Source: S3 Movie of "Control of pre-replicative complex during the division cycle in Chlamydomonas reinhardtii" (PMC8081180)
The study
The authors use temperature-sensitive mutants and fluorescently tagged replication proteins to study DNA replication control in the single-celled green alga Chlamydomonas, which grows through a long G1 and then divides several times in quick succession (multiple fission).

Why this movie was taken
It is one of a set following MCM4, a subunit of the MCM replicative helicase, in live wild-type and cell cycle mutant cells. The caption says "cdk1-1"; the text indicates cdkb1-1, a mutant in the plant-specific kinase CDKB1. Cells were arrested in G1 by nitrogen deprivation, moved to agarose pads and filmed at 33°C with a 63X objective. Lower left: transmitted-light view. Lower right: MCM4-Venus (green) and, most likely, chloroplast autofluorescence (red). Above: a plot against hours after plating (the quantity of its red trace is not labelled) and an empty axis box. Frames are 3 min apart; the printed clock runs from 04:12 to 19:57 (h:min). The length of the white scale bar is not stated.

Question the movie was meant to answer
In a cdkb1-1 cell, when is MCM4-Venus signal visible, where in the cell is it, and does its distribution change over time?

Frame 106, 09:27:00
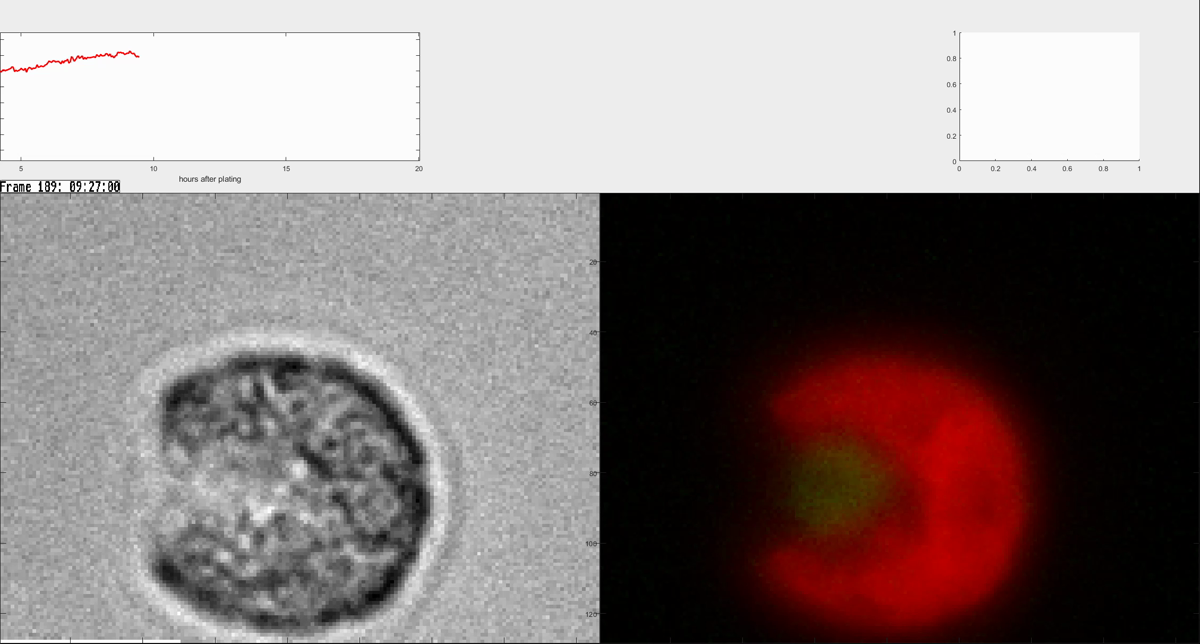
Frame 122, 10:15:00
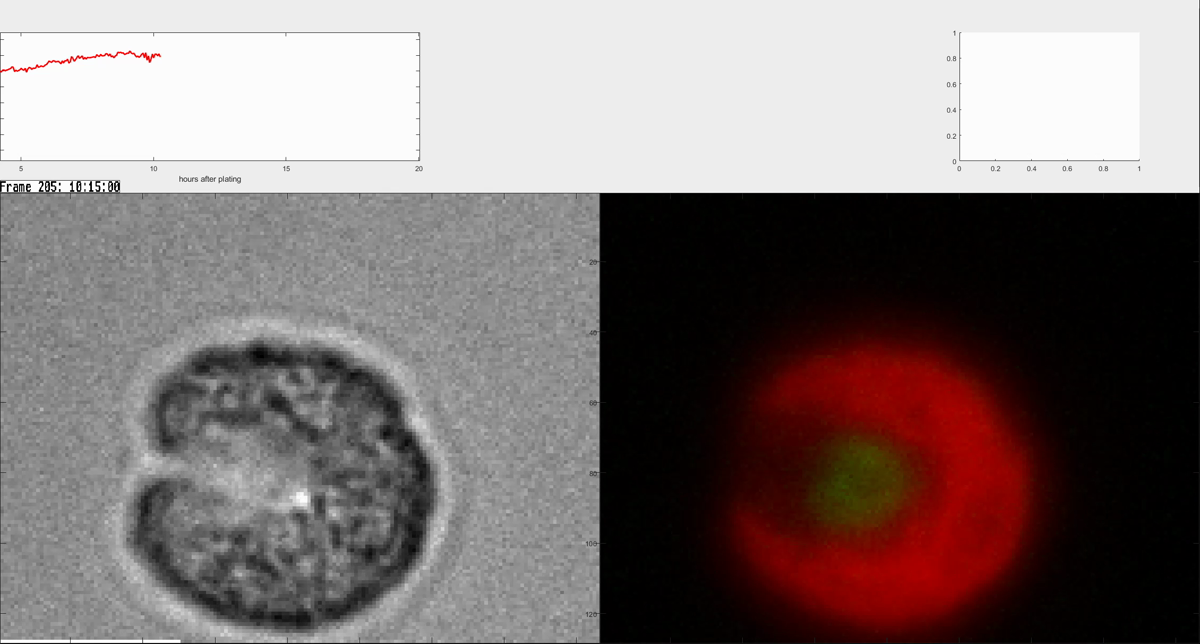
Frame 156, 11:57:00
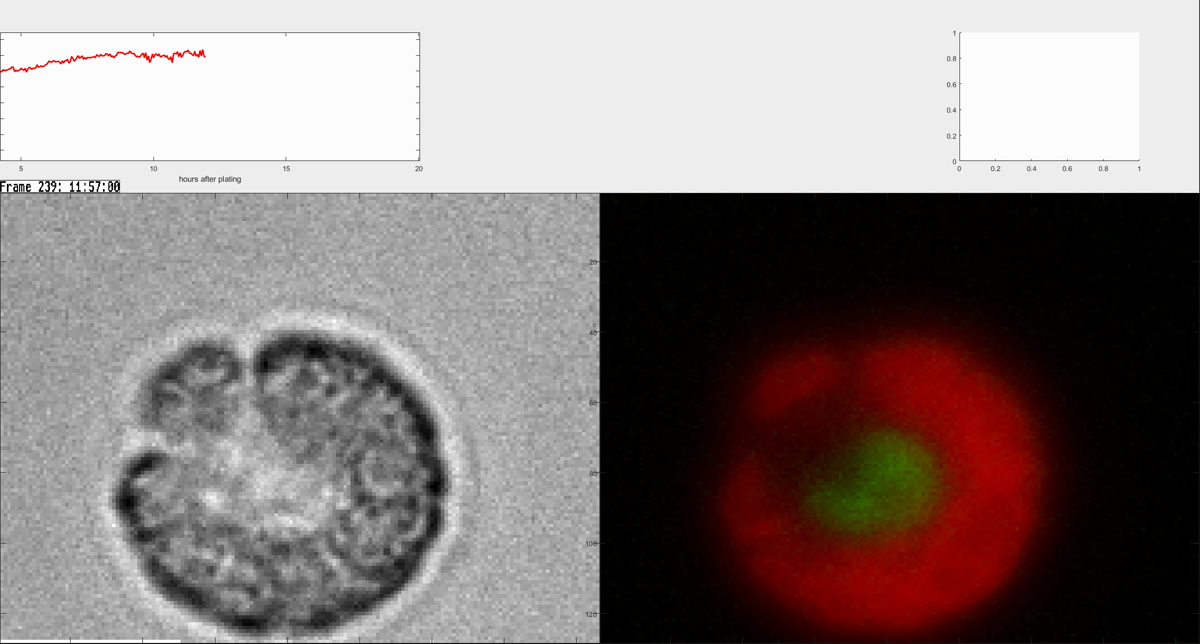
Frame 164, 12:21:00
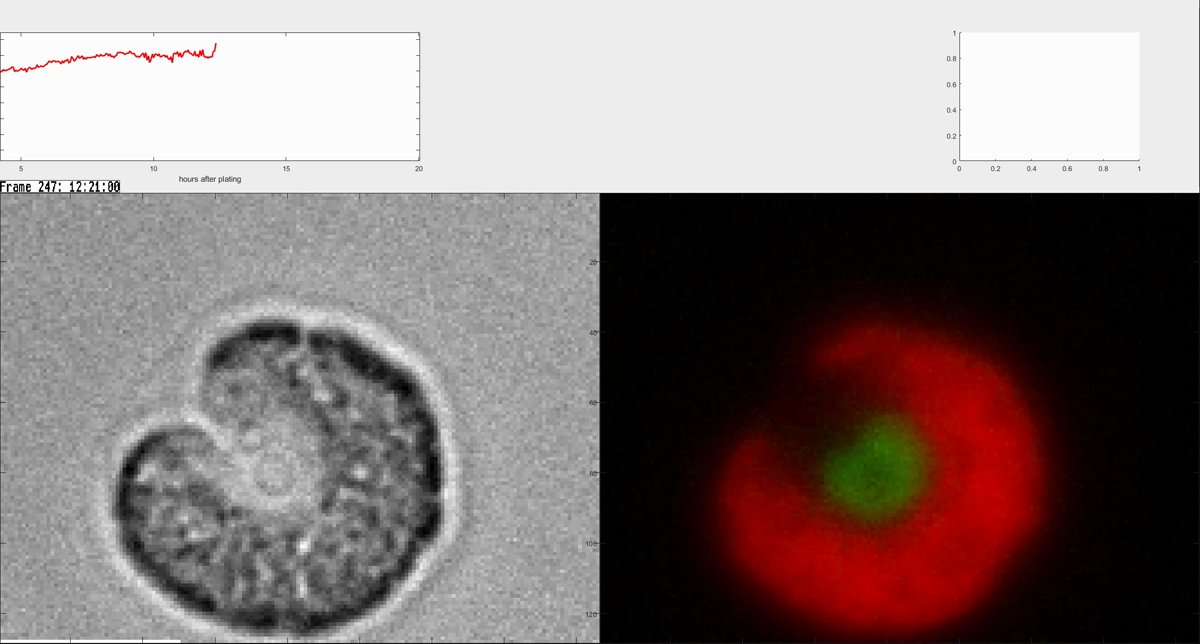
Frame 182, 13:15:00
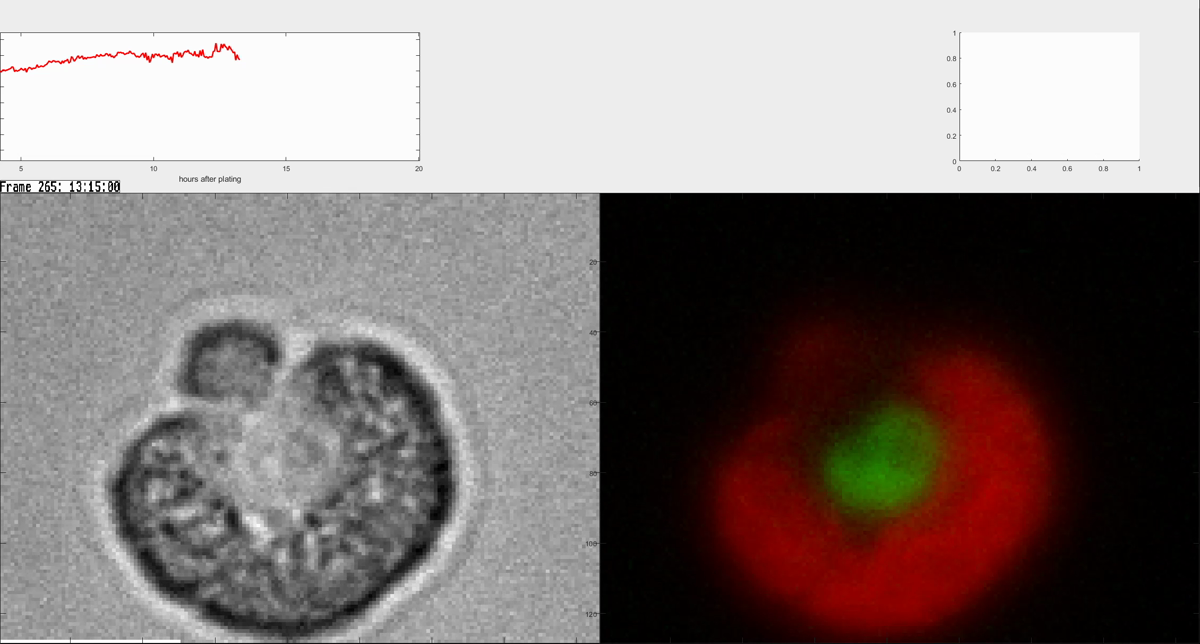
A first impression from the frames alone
Pyrenoid fades as the first notch forms and is not clearly seen again in the undivided cell. The frames show a sharp pyrenoid ring in transmitted light, with a brighter chloroplast rim around it, through about 08:42-09:09. The ring blurs by 09:27, a remnant survives at 09:36, and by 10:03 the sampled frames show neither ring nor rim. The chloroplast then looks even or mottled to 19:57, although several later focal planes pass through the nucleus and the cup base. The notes ascribe this to tilt, but nearly 10 h without a clear reappearance, through turns and focus shifts, is long for that. Established knowledge: the Chlamydomonas pyrenoid can disperse in phase-transition fashion around division and re-form afterwards. Inference: the cell may enter a division programme that dissolves the pyrenoid without mitosis completing, then fail to rebuild it because it never exits division. That would separate an organelle division signal from CDKB1-dependent nuclear division. Tilt, or starch granules hiding the ring, remain possible.

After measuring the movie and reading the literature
Pyrenoid ring fades as division notch forms
In the one filmed algal cell of this division mutant, the sharp outline of the carbon-fixing pyrenoid fades over about an hour as the first notch forms, but the movie cannot show that the pyrenoid dissolved or that it stayed lost.

The tests that would settle this are missing: no labelled pyrenoid, no z-stack, no G1-arrested control and only one cdkb1-1 cell. The one available check on lasting loss, a cyclin-B mutant movie, came out against it.

The pyrenoid is the Rubisco-rich body in the base of the algal chloroplast. In this cell it is a sharp ring for about five hours. The fading of that ring is real in 1 of 1 cdkb1-1 cells. A tracked ring score beat equal windows elsewhere in the same chloroplast in every frame to frame 100, and in none from 111 to 130. Texture contrast held, so gross defocus is unlikely.

Two corrections follow. First, the body is not gone at 10:03. A chlorophyll-poor spot near the site fills between frames 106-112 (basin depth 0.072) and 138-144 (0.001). The measure has weaknesses: it missed an obvious ring at frames 82-88, and it rose before it fell. The cell also turned as the ring faded. Real change in the pyrenoid is favoured, but turning is not excluded. Second, 'not seen again' is not established. Faint, inconsistent outlines appear at frames 134-151, and after about frame 160 a single plane through a mottled cup cannot exclude a small pyrenoid.

Among five other movies, a large ring weakens or shrinks near the first indentation by eye in three: cycb-5 and two cdc27-6. Only cycb-5 was measured, where the score falls but the cell also turns. None of the three supports lasting loss. In cycb-5 a smaller ring is visible by eye at frames 58-74, 108-116, 126-134 and 148 of the notched cell, and one cdc27-6 cell keeps a smaller ring. The red spot is not a dependable sign, as the cycb-5 ring shows little of it. Wild-type movies were uninformative.

That the division programme shrinks or disperses the pyrenoid here is inference. It resembles published wild-type dispersal, which needs the kinase KEY1, but at 1-1.5 h it is far slower than the published 5-10 min. Notching without a spindle in cyclin B mutants is also published. The source paper's passages, Fig 6 and S2 Table do not address the pyrenoid.

What is left as new is small: a fading ring in one unlabelled cell whose division was blocked. Independence from CDKB1 is untested. Z-stacks of tagged Rubisco or EPYC1 in cdkb1-1, cycb-5 and a G1 arrest would decide. An intact pyrenoid through the notch phase, or equal ring loss in cells that never notch, would refute it.

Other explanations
1. Turning or movement out of the single focal plane (about 30% as the whole cause; the main limit after frame 160). For: ring centre shifts at frames 65-105; in S4 the ring comes and goes between frames. Against: dark spot still in view when the ring has gone.
2. Starch or granules masking or remodelling the outline, matrix intact (about 13%). For: granules around the site at frames 110-114; hour-scale change. Against: the spot itself fills, though the spot is an imperfect sign.
3. Stress, light damage or CO2 change during filming at 33°C (about 5%). For: red mean falls from 134 to about 95; high CO2 dissolves pyrenoids. Against: growth and MCM4 accumulation continue. Not tested.
4. Display artefact (about 2%): the score is normalised to each frame's texture, and both channels change.

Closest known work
Nearest: PMC13086578 (KEY1 paper; opened passages). Wild-type pyrenoids dissolve before each chloroplast division and recondense after, and KEY1 is necessary. Same: loss around division. Differs: labelled matrix, dividing cells, 5-10 min; passages read contain no CDKB1 test.
PMC10473226 (review; opened passages): part of the matrix disperses about 20 min before pyrenoid division; fission takes about 7 min; some daughters form pyrenoids de novo (citing Freeman Rosenzweig et al. 2017, which was not found by search, a check, and not opened).
PMC9448001 (opened passages): cycb1 cells form a notch without a spindle or furrow extension; no pyrenoid passage returned.
PMC12632510: preprint of the KEY1 paper, seen in search only.
Left as new: only that a pyrenoid ring fades, in one unlabelled cdkb1-1 cell, as a notch forms without completed division.

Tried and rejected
- First detector script gave no output; replaced.
- Untracked detections after frame 110 jumped between granules and edges; not used.
- The cycb-5 tracker stayed at the old site when the cell turned at about frame 62. It scored 0% of frames from 50 onward, including frames with a ring visible by eye, so later rings in S4 are unquantified.
- The basin metric missed an obvious ring at frames 82-88 and was followed at a fixed position after frame 165; used only for the trend in frames 106-144.
- Red-mask solidity did not time the notch: it dipped at frames 98-112, recovered, then fell after 160. Notch timing is by eye.
- Wild-type movies could not serve as a timing control.

